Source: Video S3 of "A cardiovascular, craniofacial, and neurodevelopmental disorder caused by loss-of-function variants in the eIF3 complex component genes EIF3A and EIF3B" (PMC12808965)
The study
EIF3 is a protein complex that helps start translation of mRNA. The authors collected people with variants in EIF3A or EIF3B and used CRISPR-Cas9 to make zebrafish mutants in the orthologous genes, eif3s10 and eif3ba, to test what these genes do in development, including in the heart.

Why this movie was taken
It belongs to a set of three movies comparing wild-type, eif3s10-/- and eif3ba-/- zebrafish at 3 days post-fertilization. This one should be a homozygous eif3ba-/- embryo. Blood is visualized with the Tg(gata1:dsRed) reporter, shown here in greyscale, so bright signal is expected to mark blood cells. Single panel, one whole live embryo, on a Zeiss AXIO Zoom V16 microscope. Frame interval and scale are not stated for this movie, and no clock or scale bar is printed.

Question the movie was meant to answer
Does the heart beat, and do the labelled blood cells move through the trunk, in this embryo?

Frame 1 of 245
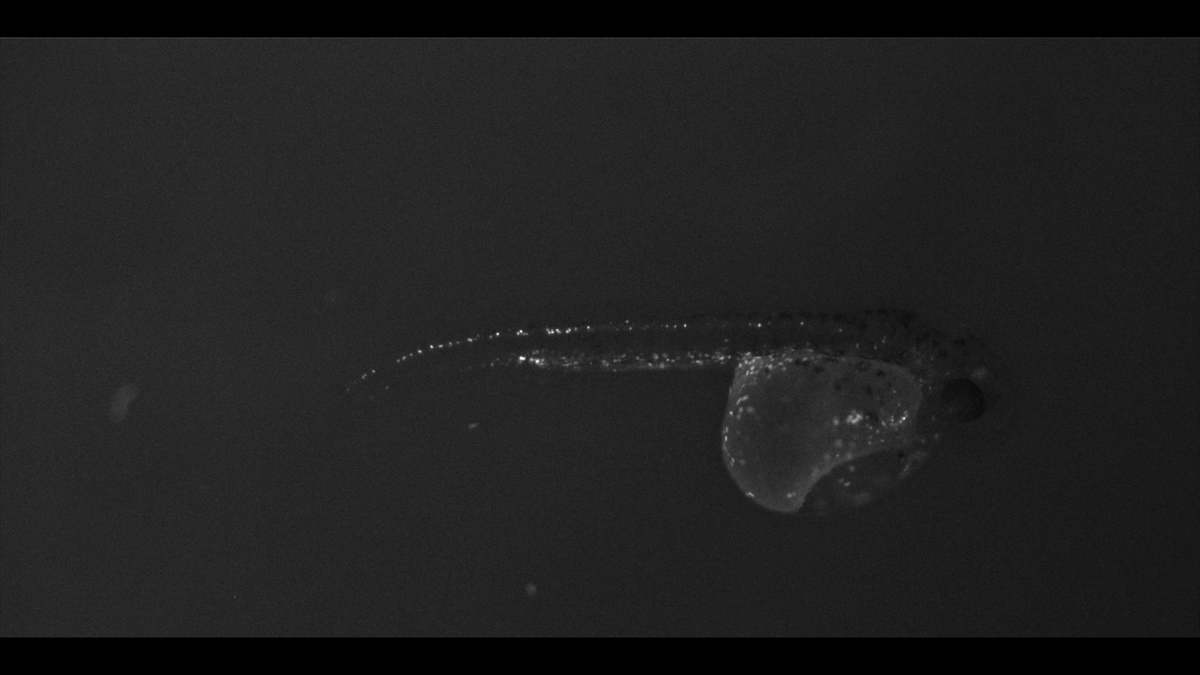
This is a zebrafish circulation at 3 days, when the heart should be driving gata1:dsRed-labelled primitive red cells out through the dorsal aorta, back through the caudal and cardinal veins, and over the yolk in the common cardinal veins to the atrium. eIF3 helps load ribosomes onto mRNA, so losing Eif3ba should limit protein synthesis as maternal supplies run down. The movie tests whether the heart still beats and moves blood.

The embryo has formed blood: reporter-positive cells lie along the ventral trunk, where the axial vessels run, and over the yolk, with a cluster near the heart inlet. The cells can be picked out individually, which suggests sparse blood, though a single frame cannot count them. Toward the tail the ventral row thins out beyond a bright cluster, possibly pooled cells. A separate dorsal row reaches almost to the tail tip; it may be reporter-positive spinal cord cells rather than blood, and whether it stays still will help decide.

The yolk is large, and a dark, swollen space indents it below the head, consistent with pericardial oedema, so fluid balance and probably cardiac function are already impaired. The head and eye look small. Beating and flow cannot be judged yet.

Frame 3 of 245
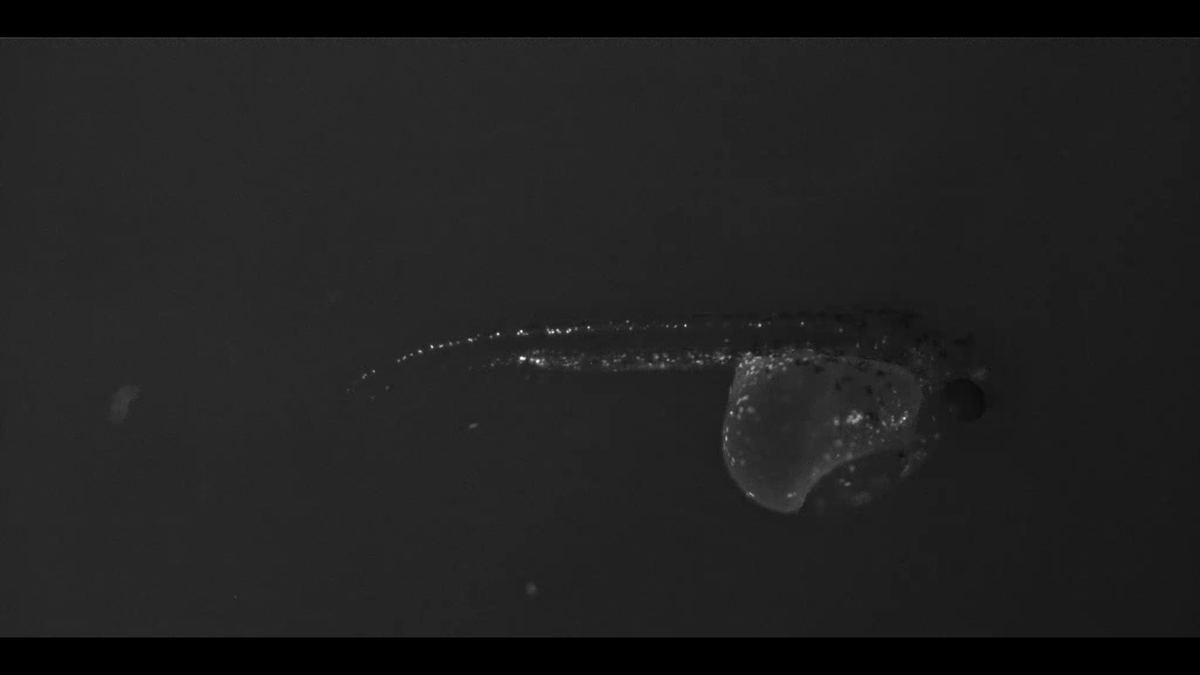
Over these three frames the embryo shows no clear blood transport. Reporter-positive cells along the ventral trunk, including the bright cluster toward the tail, keep essentially the same arrangement, and so do those over the yolk and near the heart inlet. In healthy larvae at this age, aortic cells travel fast enough that the pattern usually reshuffles between frames at video rate. This stillness therefore hints at weak or absent flow, with cells perhaps resting in the vein or lodged in tissue. The frame interval is unknown, though, and the sample could fall between heartbeats, while compression may hide small shifts of faint cells.

The dorsal row also stays fixed, which fits spinal cord cells, but stillness cannot separate them from blood while the ventral cells are equally still. No chamber contraction can be made out in the swollen pericardial region, so whether the heart beats remains open.

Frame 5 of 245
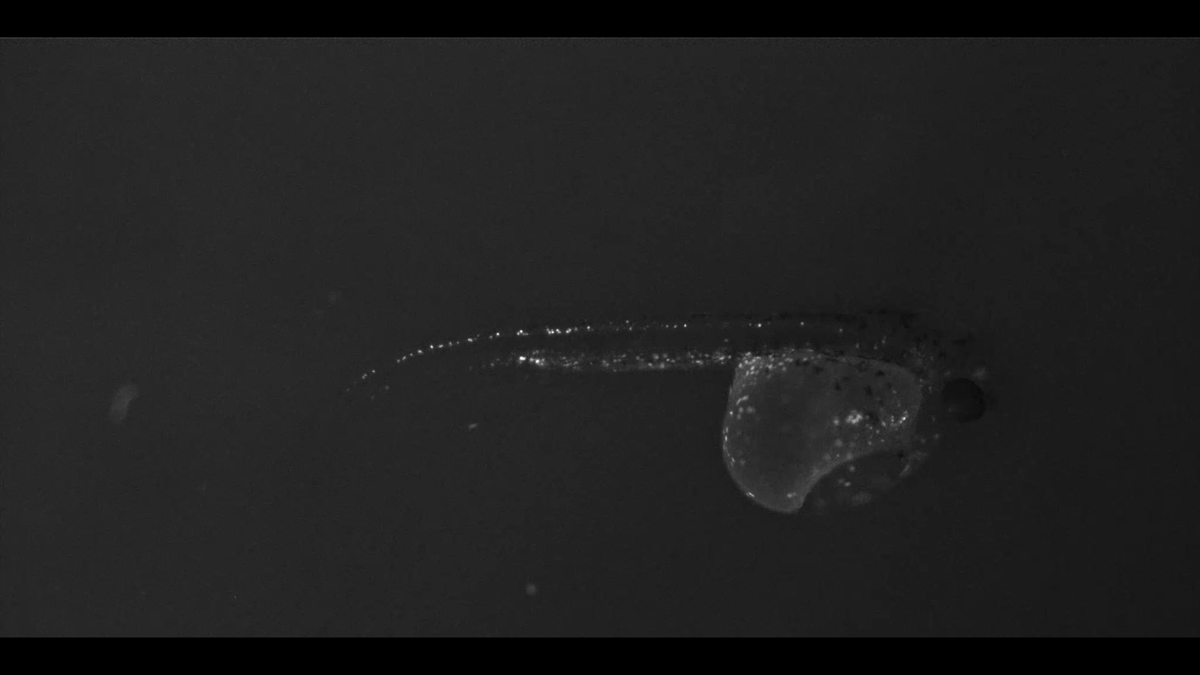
Blood still shows no clear movement, now across five frames. The most telling site is the yolk surface, where the common cardinal vein should return blood to the atrium. There the clump of gata1:dsRed cells and the short curved row nearer the head keep the same cell-by-cell arrangement. Flowing blood would tend to pull such groups apart, so these cells are probably sitting in stagnant blood, stuck to the vessel wall, or trapped outside the circulation.

The ventral trunk row and its bright tailward cluster also hold their pattern, so the stillness is not confined to one vessel. That would fit a weak pump or blocked inflow better than a single local blockage, but the interval may be very short.

Faint differences in the swollen pericardial region are no larger than frame-to-frame flicker, so they are not evidence of a heartbeat. A weak beat that moves few cells remains possible.

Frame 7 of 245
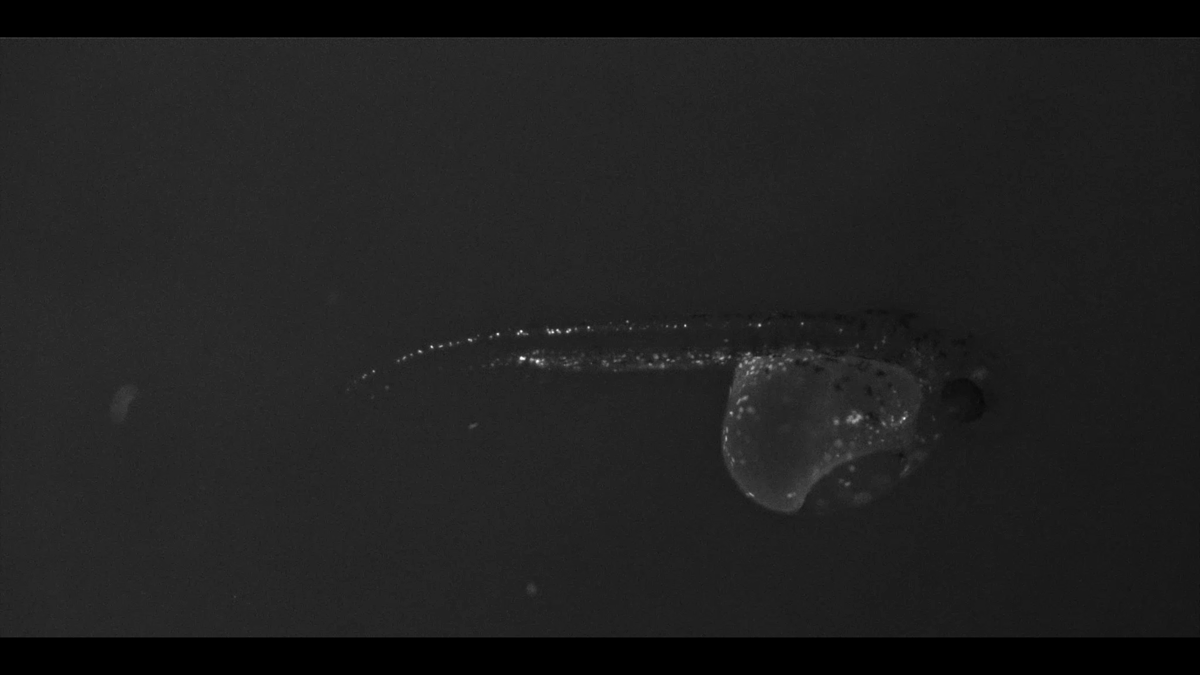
The embryo again shows no blood transport that can be followed. Along the ventral trunk, the brightest gata1:dsRed cells, including the tailward cluster, stay where they were, and so do the cells lining the back edge of the yolk. These are probably lodged or wall-attached cells, or cells resting in stagnant venous blood.

The fainter cells packed between them along the axial vessels also keep their arrangement. They differ between frames only in graininess, and by no more than equally faint cells of the dorsal row do. The whole ventral row is therefore standing still over this interval, faint cells as well as bright ones, which argues against aortic flow hidden among the bright stationary cells.

The dorsal row keeps its spot-by-spot spacing, which fits fixed spinal cord cells but cannot separate them from blood while the ventral cells are equally still. The swollen pericardial region shows no contraction, so a heartbeat remains neither shown nor excluded.

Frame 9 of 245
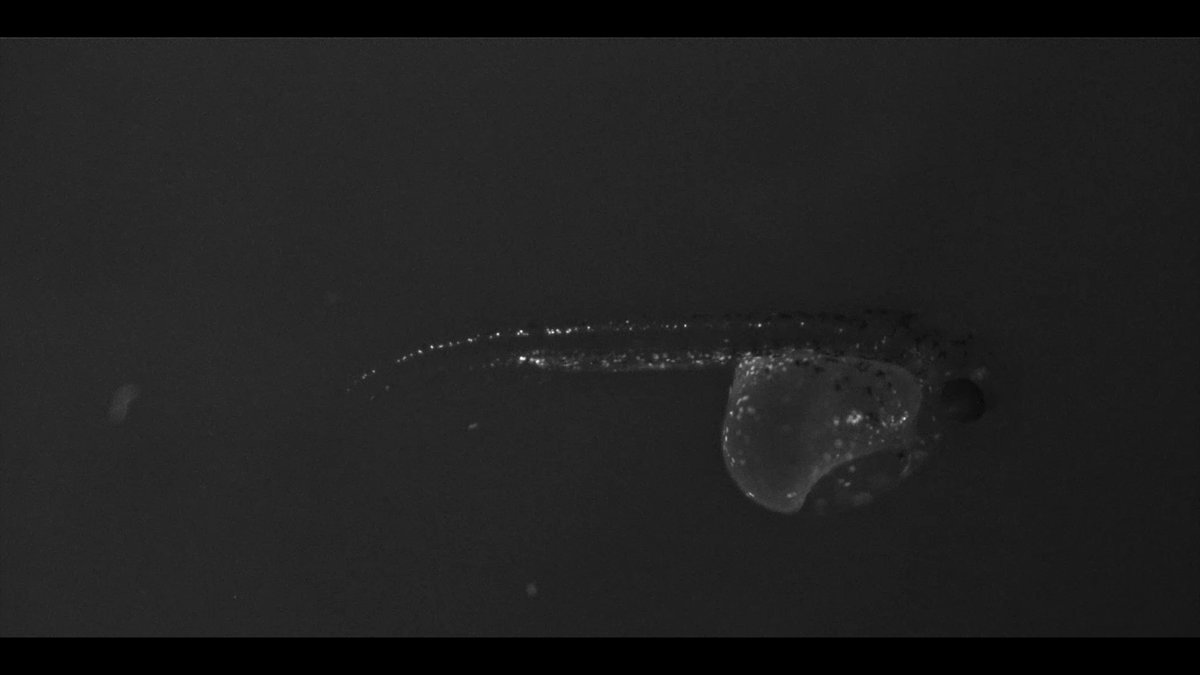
The embryo again moves no blood that can be followed. The tail is informative because aortic blood should turn there into the caudal vein. The bright gata1:dsRed cluster stays in place, the few faint cells tailward of it show no passage around a bend, and the isolated cells near the tail tip also hold position. Either little blood reaches this turn, or the interval is too short to catch it. The cluster could be pooled red cells at the end of a poorly perfused loop, or blood cells held in the caudal haematopoietic tissue, which normally lies in this region.

Just trunkward of the cluster, the fainter cells keep their positions too, so there is no sign of drift or rocking in the axial vessels. The dorsal row keeps its spacing, and the swollen pericardial region shows no beat in these first nine frames, which may be too short a stretch to include one.

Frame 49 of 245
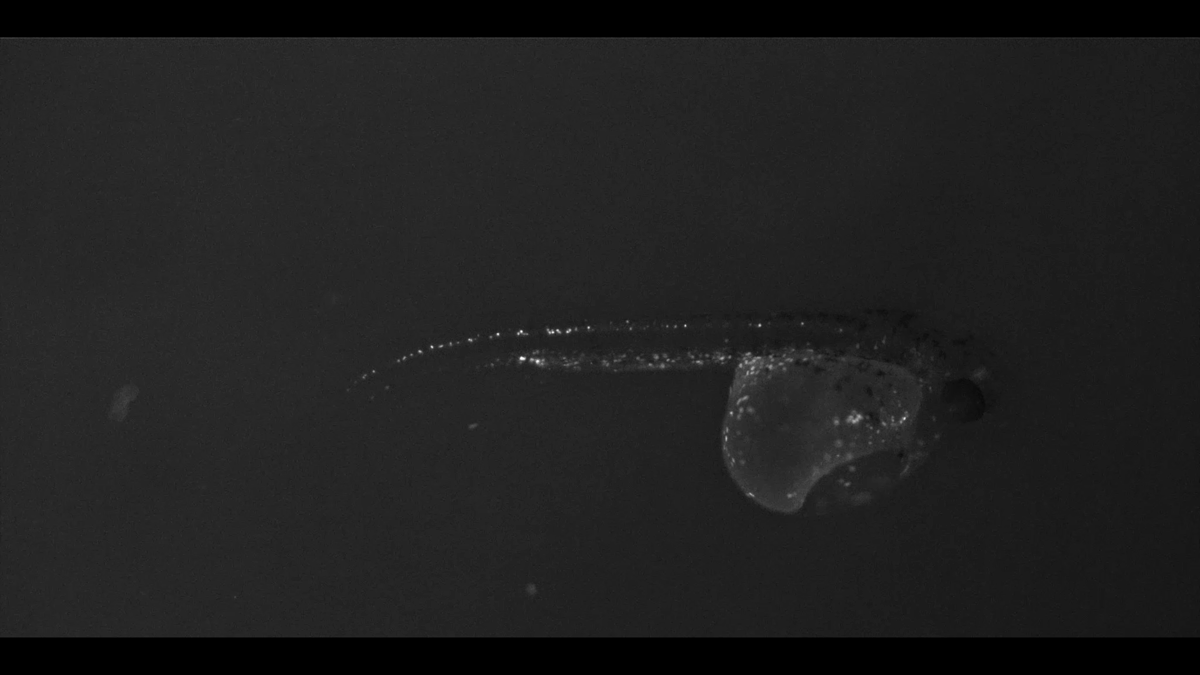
The heart is beating. At the front of the yolk, where the pericardial space narrows toward the eye, two small labelled spots are pulled together toward the bright strand in the pericardium, held there for about five frames, then released. This happens twice in these forty frames, beginning at about frames 12 and 31, with the same small excursion each time. The position and repeat fit a contracting heart carrying a few red cells, although the chamber cannot be named.

The beat does not move the trunk blood. Between the tailward cluster and the yolk, both bright and faint gata1:dsRed cells keep the arrangement they had at frame 9, as do the cluster, the yolk groups and the dorsal row. The pump is therefore probably too weak, or too poorly connected to the vessels, to drive flow there.

Only near the tail do cells travel. Two faint cells just tailward of the cluster creep toward the trunk, the farther one by nearly two cell widths. That is the direction of caudal venous return, so very slow flow is possible, but crawling cells would look similar.

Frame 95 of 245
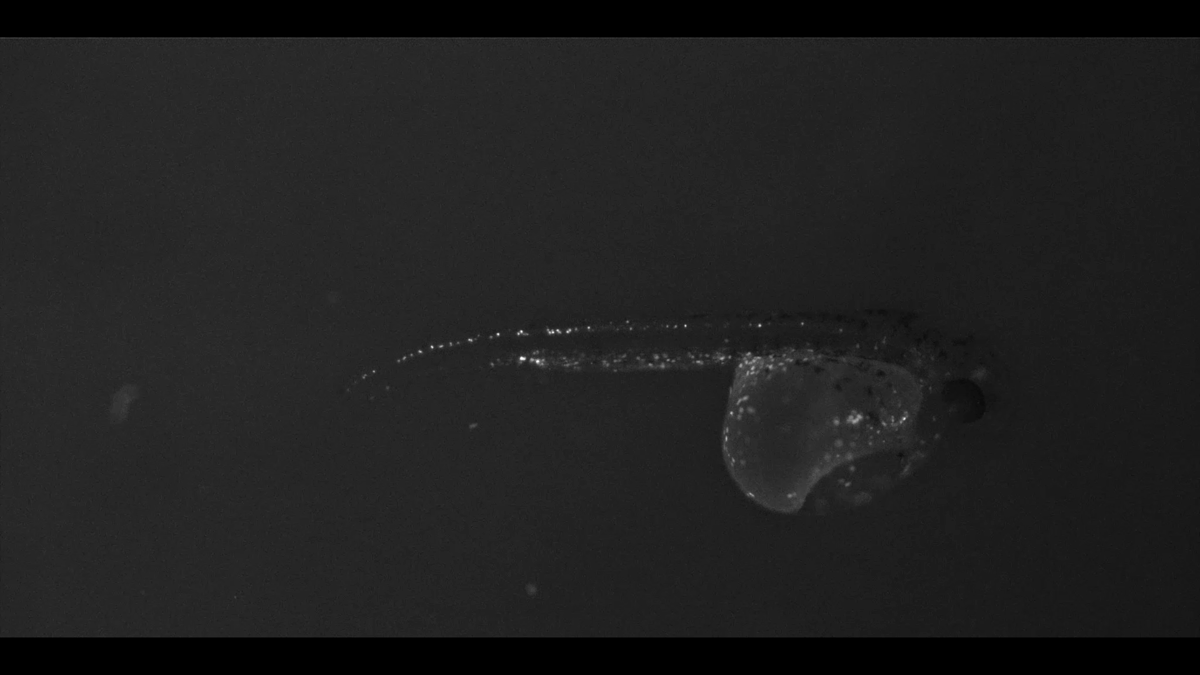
The heart keeps a steady rhythm while the trunk blood stays still. Three more contractions begin at about frames 50, 69 and 89, so the spacing remains 19 to 20 frames, and each briefly pulls the labelled spots toward the pericardial strand. A rhythm this regular makes a twitch of the body an unlikely source.

Between the tailward cluster and the yolk, the gata1:dsRed cells hold the same pattern as forty-six frames earlier, through all three beats. The stroke therefore ejects too little blood to shift these cells, or the cells are packed or adherent in a vessel that is not perfused. The cluster, the yolk groups and the dorsal row also remain fixed.

The creeping cells near the tail continue toward the trunk. The nearer one reaches a stationary cell at about frame 75, and that spot looks brighter from about frame 78 onward, as expected if the two overlap. The farther one advances by about one more cell width. This is far slower than venous blood in the wild-type companion movie, whose cells visibly advance in every frame.

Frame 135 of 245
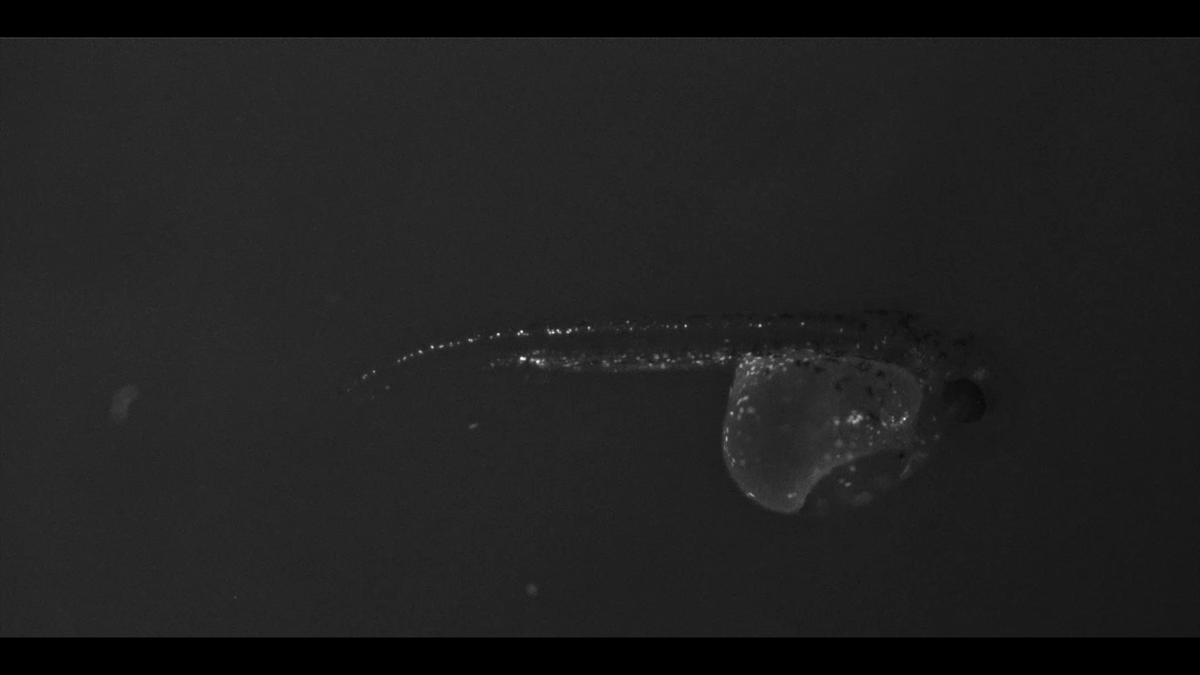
The heart beats twice more, at about frames 109 and 128, without changing the state of the circulation. Between the tailward cluster and the yolk, the gata1:dsRed cells again keep their positions and density, so the contractions neither carry cells into this stretch nor wash them out.

The cells on the yolk are not cleared either. The groups along its back edge and near the heart inlet remain in place, although they lie along the route by which blood should return to the atrium. They are probably adherent, in stagnant blood or outside the vessels. With so little returning, a contracting heart would have little to pump.

Near the tail, the farther creeping cell advances by less than one cell width and is slowing. Just trunkward of the stationary cell, a faint cell becomes distinct and moves slowly toward the trunk. It may be the nearer creeping cell after passing, but its identity was lost where they overlapped. The dorsal row keeps its spacing.

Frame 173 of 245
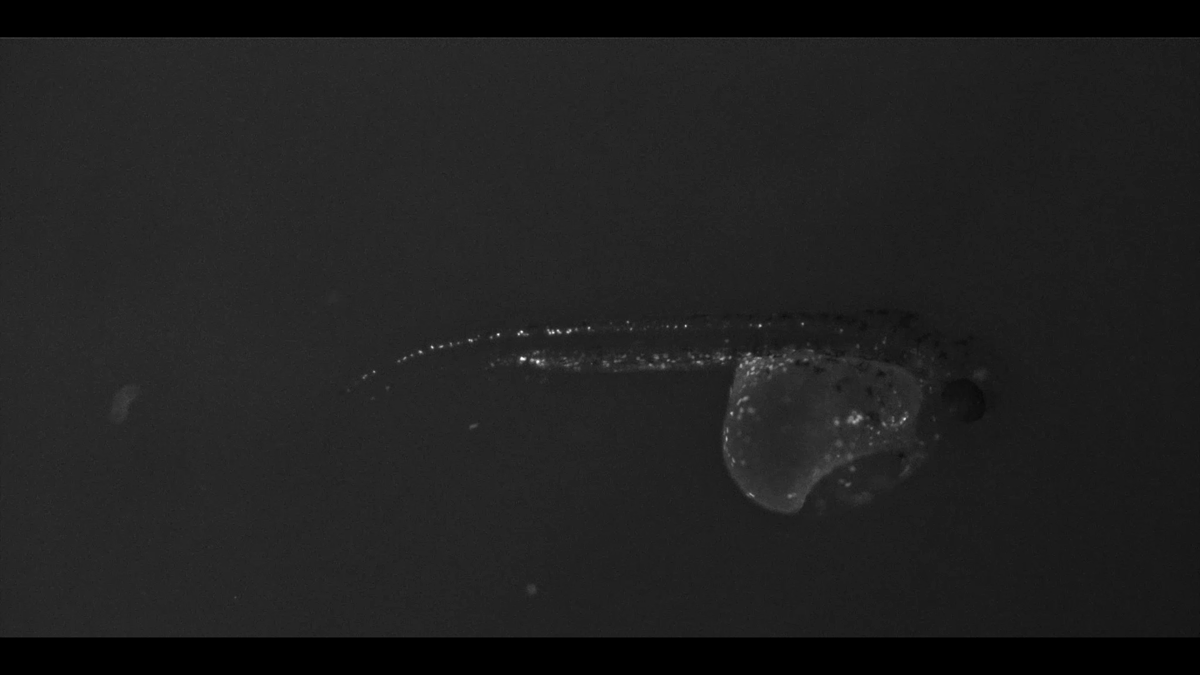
The embryo's circulation has neither failed further nor recovered over these thirty-eight frames. The heart contracts at about frames 149 and 168, still at the same spacing and with a similar small excursion, so the pacemaker keeps firing regularly and the muscle responds. Between the tailward cluster and the yolk, the gata1:dsRed cells still hold their positions, and the yolk groups and dorsal row do the same. Beating and blood transport are thus uncoupled in the trunk.

The slow cells near the tail keep edging toward the trunk, the farther one by only about half a cell width. Whatever moves them is feeble and local: it does not displace the neighbouring cluster.

The held cells have not been washed away or visibly joined by more, so they are probably a stable trapped or adherent pool. One guess is that limited translation leaves the heart muscle short of contractile protein, but a poorly formed heart tube, oedema or poor vessel connections could weaken flow as well.

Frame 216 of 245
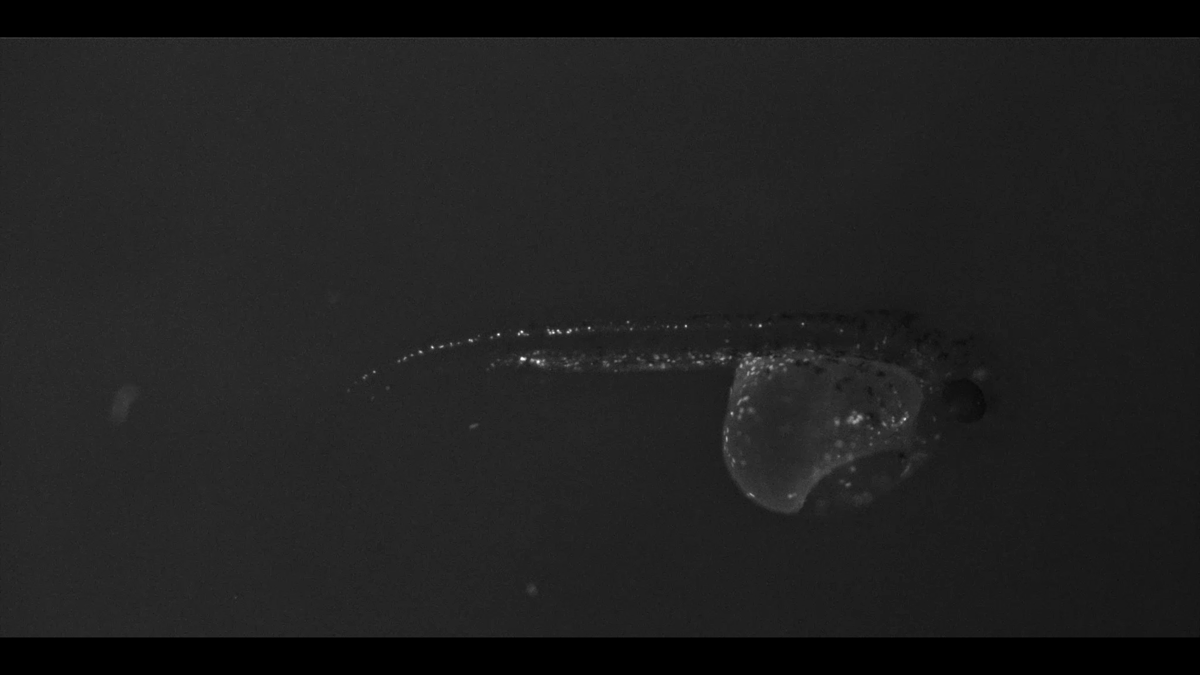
The embryo keeps the same state: a beating heart and still trunk blood. Contractions at about frames 187 and 207 again pull the labelled spots toward the pericardial strand and release them, so the rhythm has not slowed or become visibly irregular.

Between the tailward cluster and the yolk, the gata1:dsRed cells remain in register, as do the cluster, the yolk groups and the dorsal row. Farther forward, where the trunk vessels run over the yolk, one labelled cell rises slightly in brightness around each beat and dips several frames later, without leaving its place. The pulse probably reaches that vessel or its surroundings as a faint nudge, but carries no cells along.

The held pool has not obviously grown, which argues against rapid, ongoing clotting or trapping during the recording. Near the tail, the farther creeping cell has almost stopped, about one cell width short of the stationary cell. The swollen pericardial space keeps its outline.

